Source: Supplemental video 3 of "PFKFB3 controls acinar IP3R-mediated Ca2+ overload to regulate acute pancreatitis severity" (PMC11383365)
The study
The authors use mouse models of pancreatitis and acinar cell lines to test what the glycolytic regulator PFKFB3 does in the disease, including in calcium handling by pancreatic acinar cells.

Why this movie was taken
It is one of six two-photon movies of mouse pancreas imaged in vivo. The calcium probe Fluo-4 (green, brighter when free calcium rises) was infused backwards through the main pancreatic duct. Palmitoleic acid (POA) or its ethyl ester (POAEE) was injected locally for 20 s as the stimulus. The set compares control mice (DMSO), mice given the PFKFB3 kinase inhibitor KAN0438757 1 h earlier, and mice with pancreas-specific Pfkfb3 knockout (Pdx1-Cre). The caption gives only the video number, so the stimulus and group are not certain; by order it may be knockout with POA. Single panel, no labels. Acquisition was at 2 frames/s; the real interval between these 40 frames and the time of injection in the movie are not stated. No scale bar is shown.

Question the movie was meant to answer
Does Fluo-4 signal in the pancreatic tissue change over the recording, and if so where, when and in which direction?

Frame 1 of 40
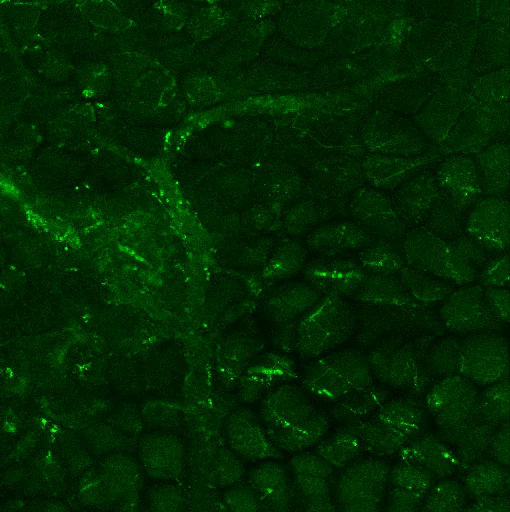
The exocrine pancreas is built of acini, clusters of secretory cells that release digestive enzymes into a narrow central lumen draining into ducts. Normally, secretagogues trigger brief calcium rises near the apical pole, where they drive granule exocytosis, and pumps then clear the calcium. In other work, POA and POAEE empty internal stores and open store-operated calcium entry; a sustained rise then damages mitochondria, drains ATP and promotes enzyme activation and necrosis. PFKFB3 stimulates glycolysis, so the experiment asks whether it shapes this overload.

Here the tissue looks calcium-quiet: most rounded acinar profiles hold only weak, fairly even Fluo-4 signal, and none is bright throughout. The strongest signal lies in short lines and puncta within or between these profiles, probably lumens and apical borders that received dye from the duct, although trapped or compartmentalised dye would look similar. A branching channel with granular edges crosses the tissue beside a diffuse, irregular patch; it is probably a duct, but a vessel or connective tissue septum is possible. Because Fluo-4 is single-wavelength and loading is uneven, brightness differences between cells do not rank their calcium. This frame serves as the reference, though whether it precedes the injection is unknown.

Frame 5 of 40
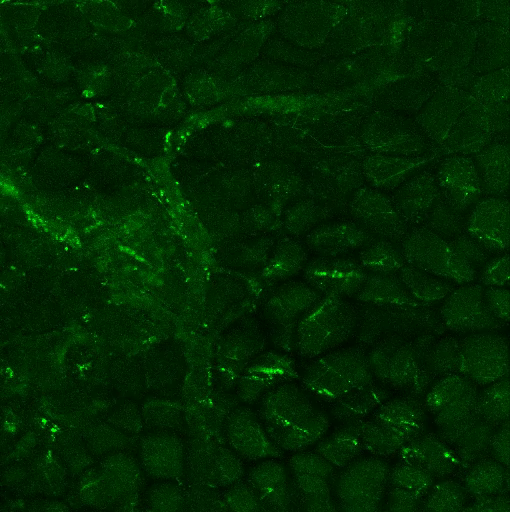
The acinar cells stay calcium-quiet over this interval. No acinus brightens as a whole, no local rise spreads from an apical border, and no wave passes between neighbours, so there is no sign yet of the store release and calcium entry that POA would be expected to trigger. Either the stimulus has not reached these cells or they have not responded; without the injection time, the movie cannot separate these.

The bright lines inside acini keep their places and roughly their strength. That steadiness weakens the idea that they are brief apical calcium spikes and favours dye held in lumens or compartments, although a steady local calcium elevation is still possible. Most puncta on the branching channel are also fixed, but one round punctum in its interior creeps along the channel axis by a little less than its own width while its neighbours stay put. It may be a particle or cell inside a hollow channel, though the step is still small. The diffuse patch beside the channel changes slightly in texture, probably through tissue motion, so I would not read it as a calcium response.

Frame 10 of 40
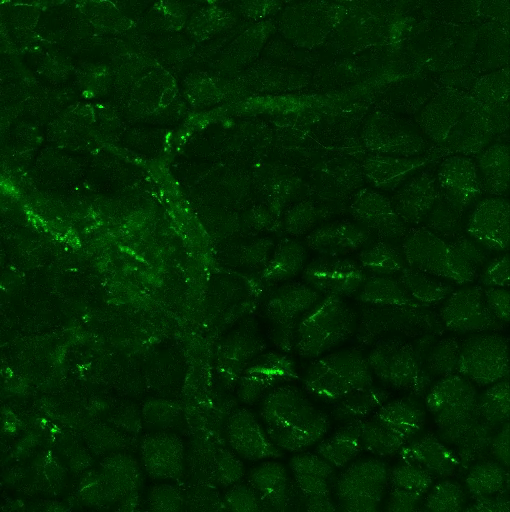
The acinar cells still show no calcium response: cell bodies keep their weak, even Fluo-4 signal, and no apical rise, wave or sustained elevation appears in any acinus. A flat signal fits resting cells in which the ER and plasma membrane calcium pumps, both ATP-driven, keep pace with leak into the cytosol. In other work POA, though not its ethyl ester, inhibits the plasma membrane pump and depletes ATP (PMC4156068), but this movie measures neither.

Inside the branching channel, the round punctum keeps moving along the axis, away from the fork, at about one pixel per frame, past granules that hold still at the edges. It is only about a tenth of an acinus wide, so a small blood cell, a platelet clump or luminal debris would fit, and the channel is probably hollow: a vessel or a duct. The bead-like lines inside acini keep their pattern, which favours held dye over repeated apical spikes. Diffuse signal is a few per cent lower across most of the field, cell bodies, patch and channel alike; bleaching or slight focal drift explains a fall this general better than a drop in calcium. Quiet cells here cannot be credited to PFKFB3 loss, because group and injection time remain unknown.

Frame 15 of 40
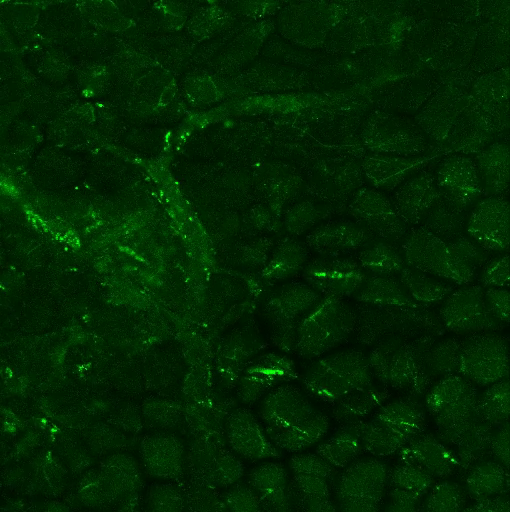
The acinar cells remain calcium-quiet, with no acinus departing clearly from its weak Fluo-4 signal and no rise starting at an apical border or passing to a neighbour. Acinar cells are coupled by gap junctions and in other work share calcium signals (PMC9165796), so the lack of even one responding cell or cluster argues against a patchy response beginning within this field. A slow rise smaller than the frame-to-frame noise would be missed.

The main event is inside the branching channel: the round punctum continues along the axis, now faster, and by frame 15 has travelled about a third of an acinus width since the first frame. Granules beside it stay fixed, so the whole tissue is not sliding. A small cell creeping or rolling on a vessel wall would move like this, as would debris pushed down a duct; the motion shows that something is carried or crawls within the channel but does not decide which kind it is. The fixed granules probably belong to the wall or to cells lining it. The thick line in the brightest acinus and one end of the beaded line nearby are now about a tenth brighter than at the start, without any change in the cytoplasm around them, so more dye in the lumen or a slow focal shift is likelier than calcium release.

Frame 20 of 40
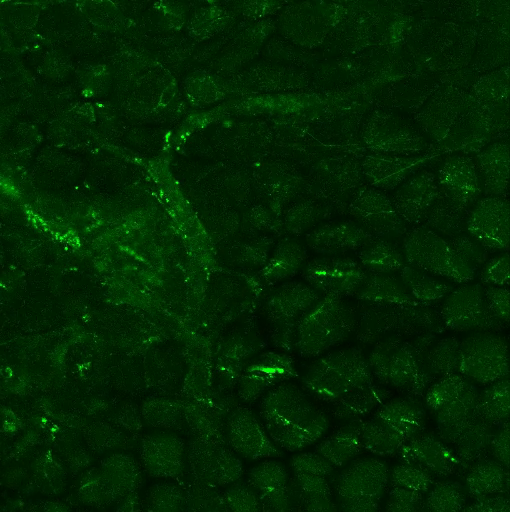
The acinar cells show no calcium response by the midpoint of this sequence: their weak Fluo-4 signal stays even, with no apical rise, spreading wave or sustained elevation. The cells also keep their outlines and their faint dye, without visible blebbing or abrupt dye loss, so there is no sign of the membrane rupture that calcium overload can eventually cause in other work. Dim loading would hide subtle damage, and overload injury may take longer than this interval.

The moving punctum leaves the wall region it had been creeping along: in frame 16 a spot of the same size and brightness lies a further third of an acinus width down the channel, and in frame 17 it is gone. If it is the same object, it detached and was swept away, which suggests flowing fluid. A blood cell or platelet clump letting go of a vessel wall would fit best; debris in a duct remains possible.

The thick line in the brightest acinus and one end of the beaded line continue to brighten slowly while the surrounding cytoplasm does not. Diffuse signal goes on falling gently across the cells, patch and channel, which keeps bleaching as a likely cause. Whether these cells have met the stimulus remains unknown, so their quiet state cannot be read as protection.

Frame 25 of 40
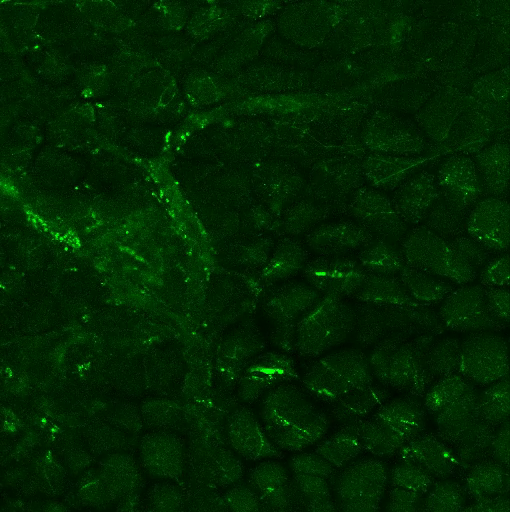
The acinar cells stay calcium-quiet through this interval: cytoplasmic Fluo-4 signal remains weak, and no apical spike, wave or sustained rise appears in any acinus. The thick line in the brightest acinus is now about a fifth brighter than at the start, and the beaded line nearby has one end stronger and the rest weaker, but the cytoplasm around them does not follow.

Near the fork of the branching channel, a cluster of granules comes into view along one wall where the signal had been smooth, and a granular strand beside the diffuse patch also brightens. Cells in or around the wall may be concentrating dye, or the tissue may be tilting slowly so that granules just above or below the plane come into focus; the movie cannot separate these.

If active dye sits in lumens, where calcium is far higher than in resting cytosol, Fluo-4 there could already be near saturation. Brightening would then mean more dye in the plane rather than more calcium. This is a guess, because Fluo-4 loaded as an ester must first be cleaved to respond, and the dye form is not stated.

Flat cytoplasm may also partly reflect poor loading: no cell has yet shown a rise that proves its dye can report one.

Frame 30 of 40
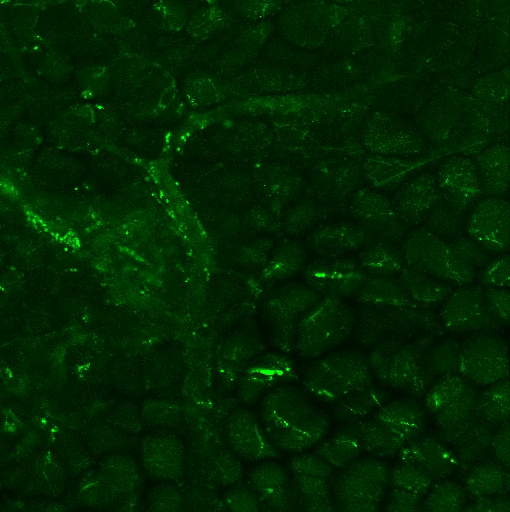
The acinar cells remain calcium-quiet: no acinus shows a cytoplasmic Fluo-4 wave or a strong, sustained elevation. One small spot appears at the end of the thick line in the brightest acinus in frame 30, which is where an apical calcium release could begin. The cytoplasm beside it does not brighten, however. A similar spot appears in frame 29 among the granules of the channel's upper branch and is gone in frame 30, so brief spots are not special to acinar cells. The frame 30 spot could be a particle or blood cell passing through, or a piece of dye-filled lumen shifted into focus by tissue motion. A single appearance cannot exclude a very local calcium rise; persistence or spread into the cell would be needed to support one.

The beaded line in the neighbouring acinus keeps its spacing as one end brightens and the rest fades, so its beads are probably fixed pockets of dye, perhaps along a narrow lumen and its side branches, rather than secretory material being moved along. The granule cluster on the channel wall near the fork keeps strengthening. One acinus across the channel's upper branch is also slightly brighter than at the start, by about a seventh after background is removed; thin strands next to it sharpen as well, so a slow focal change is likelier than calcium. The quiet state still says nothing about PFKFB3.

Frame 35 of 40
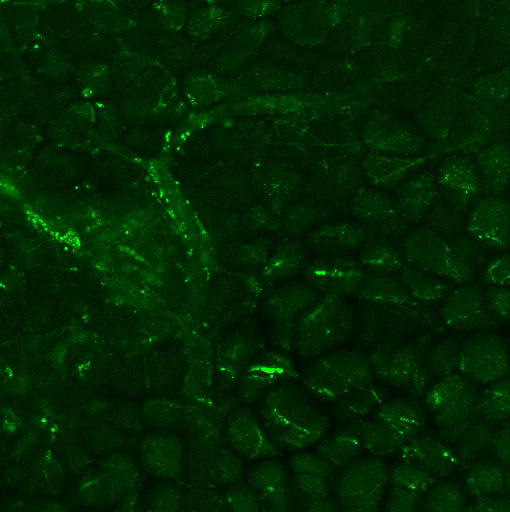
The acinar cells remain calcium-quiet: no acinus shows a strong cytoplasmic Fluo-4 rise, and no wave or sustained overload develops. The small spot at the end of the thick line in the brightest acinus is gone by the next frame and does not return, and the cytoplasm around it never brightens. It therefore fails both tests set earlier, persistence and spread, so a passing particle or momentary focal shift is the better reading. A very brief, confined apical release cannot be fully excluded, because cells can clear a small calcium pulse quickly, but that would be ordinary signalling rather than the sustained overload expected from POA.

The thick line is about a quarter brighter than at the start, and the beaded line nearby is more concentrated at one end, as dye gathering in or shifting through lumens would give. The granules along the channel wall keep their places but go on brightening near the fork, as does the granular strand beside the diffuse patch, while diffuse signal in the channel falls slightly. Uptake of dye by wall or neighbouring cells would produce this; so would a slow focal tilt. Whether the acinar cells are unstimulated, protected or too poorly loaded to report a rise remains open.

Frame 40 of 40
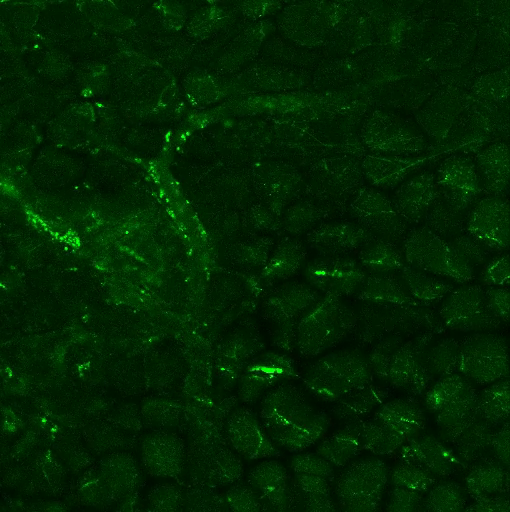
The acinar cells end the sequence without a calcium overload: cytoplasmic Fluo-4 stays weak, and no acinus develops an apical rise, wave or strong sustained elevation. Diffuse signal is about a tenth lower than at the start across most of the field, probably through bleaching or focus; one acinus across the channel's upper branch ends nearly a fifth brighter, too small and too close to refocusing strands to call a response. The thick line, one end of the beaded line and the granules near the channel's fork finish brighter than they began.

Four of the five companion recordings show what a response looks like: round bodies within the tissue, and in places much of an acinus, turn intensely bright and stay so, with the strongest regions rising about threefold or more. Nothing here approaches that; only Video 6 is similarly quiet. The contrast fits protection by Pfkfb3 loss if this is a knockout, but it is not a clean comparison. Acinar cells in the companions show granular cytoplasmic dye and dark nuclei, while these show faint smooth signal and bright lines, so they may be loaded differently and less able to report calcium. POA may also not have reached them, and its rise took 10-20 minutes to peak in isolated cells (PMC4156068). A matched control with the injection marked, and a final stimulus proving that the dye responds, would separate these.

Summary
Acinar cells secrete enzymes into narrow lumens. Apical calcium rises trigger exocytosis, and ATP-driven pumps restore low calcium. In other work, POA overwhelms this control, with ATP loss, pump inhibition and probably store-operated entry (PMC4156068). PFKFB3 may affect it through glycolytic ATP, but the direction is not obvious: in pancreatic cancer cells an inhibitor of PFKFB3 weakened the calcium pump and caused overload (PMC7114799).

Here the acinar cytoplasm stays weakly Fluo-4-positive from frame 1 to 40, without a wave, global rise or visible rupture. Diffuse signal falls by about a tenth across cells, patch and channel, most quickly at first, as bleaching would give. The spot at frame 30 lasts one frame.

Three things do change. A round punctum creeps along the inside of the branching channel in frames 1–15, lies much farther on in frame 16 and is gone in frame 17. From about frame 20, granules emerge and brighten on the channel wall near the fork, and a granular strand beside the patch strengthens throughout. The thick line in the brightest acinus brightens gradually by about a quarter, and the neighbouring beaded line becomes brighter at one end as the rest weakens. The brightness changes could reflect dye redistribution, uptake, local calcium or focal drift. Real elapsed time is unknown.

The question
The movie answers partly. Cytoplasmic Fluo-4 shows no response-like rise; most cells dim slightly with the whole field, and one acinus gains nearly a fifth as strands beside it come into focus. Locally, signal rises in the thick intra-acinar line and one end of the beaded line from about frame 6 onward, and along the channel wall from about frame 20. The diffuse fall is not special to the lower channel; the upper branch and patch fall as much or more. None of the rises spreads into cell bodies, so they do not demonstrate acinar calcium overload.

Four of the five companion movies show intensely bright, lasting signal appearing in round bodies and parts of acini; this movie and Video 6 do not. By order these two may be the knockouts, so the quiet cytoplasm would fit protection by Pfkfb3 loss. Absent stimulation, poor loading or too short a recording fit equally, and the dye pattern here, smooth with bright lines and no dark nuclei, differs from the companions. Group and injection time are unconfirmed.

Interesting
1. A punctum about a tenth of an acinus wide moves down the branching channel, slowly at first, then by a third of an acinus width in one frame, and disappears. The motion is certain; that the last spot is the same object is likely. A leukocyte or platelet clump rolling and detaching in a venule, or debris carried in a duct, would explain it. Blood-plasma and leukocyte labels with faster imaging would test this.

2. Granules emerge and brighten on the channel wall near the fork while diffuse signal falls. Wall or adjacent cells may be taking up dye; autofluorescence brought into focus by slow tissue tilt could also explain it. The pattern is fairly certain, uptake uncertain. Duct, vessel and macrophage markers, z-stacks, and imaging before dye infusion would help.

3. The brightest intra-acinar line strengthens steadily, and the beaded line consolidates at one end. Lumens may be widening or gaining dye through secretion; sustained apical calcium or focal shift are alternatives. Fast z-stacks with a calcium-insensitive luminal tracer and an acinar calcium reporter would test this. Because such lines are conspicuous in one group of acini and sparse elsewhere, retrograde dye may also have filled some ductal branches better than others; a co-infused reference dye and a final ionophore would show which cells can report calcium.

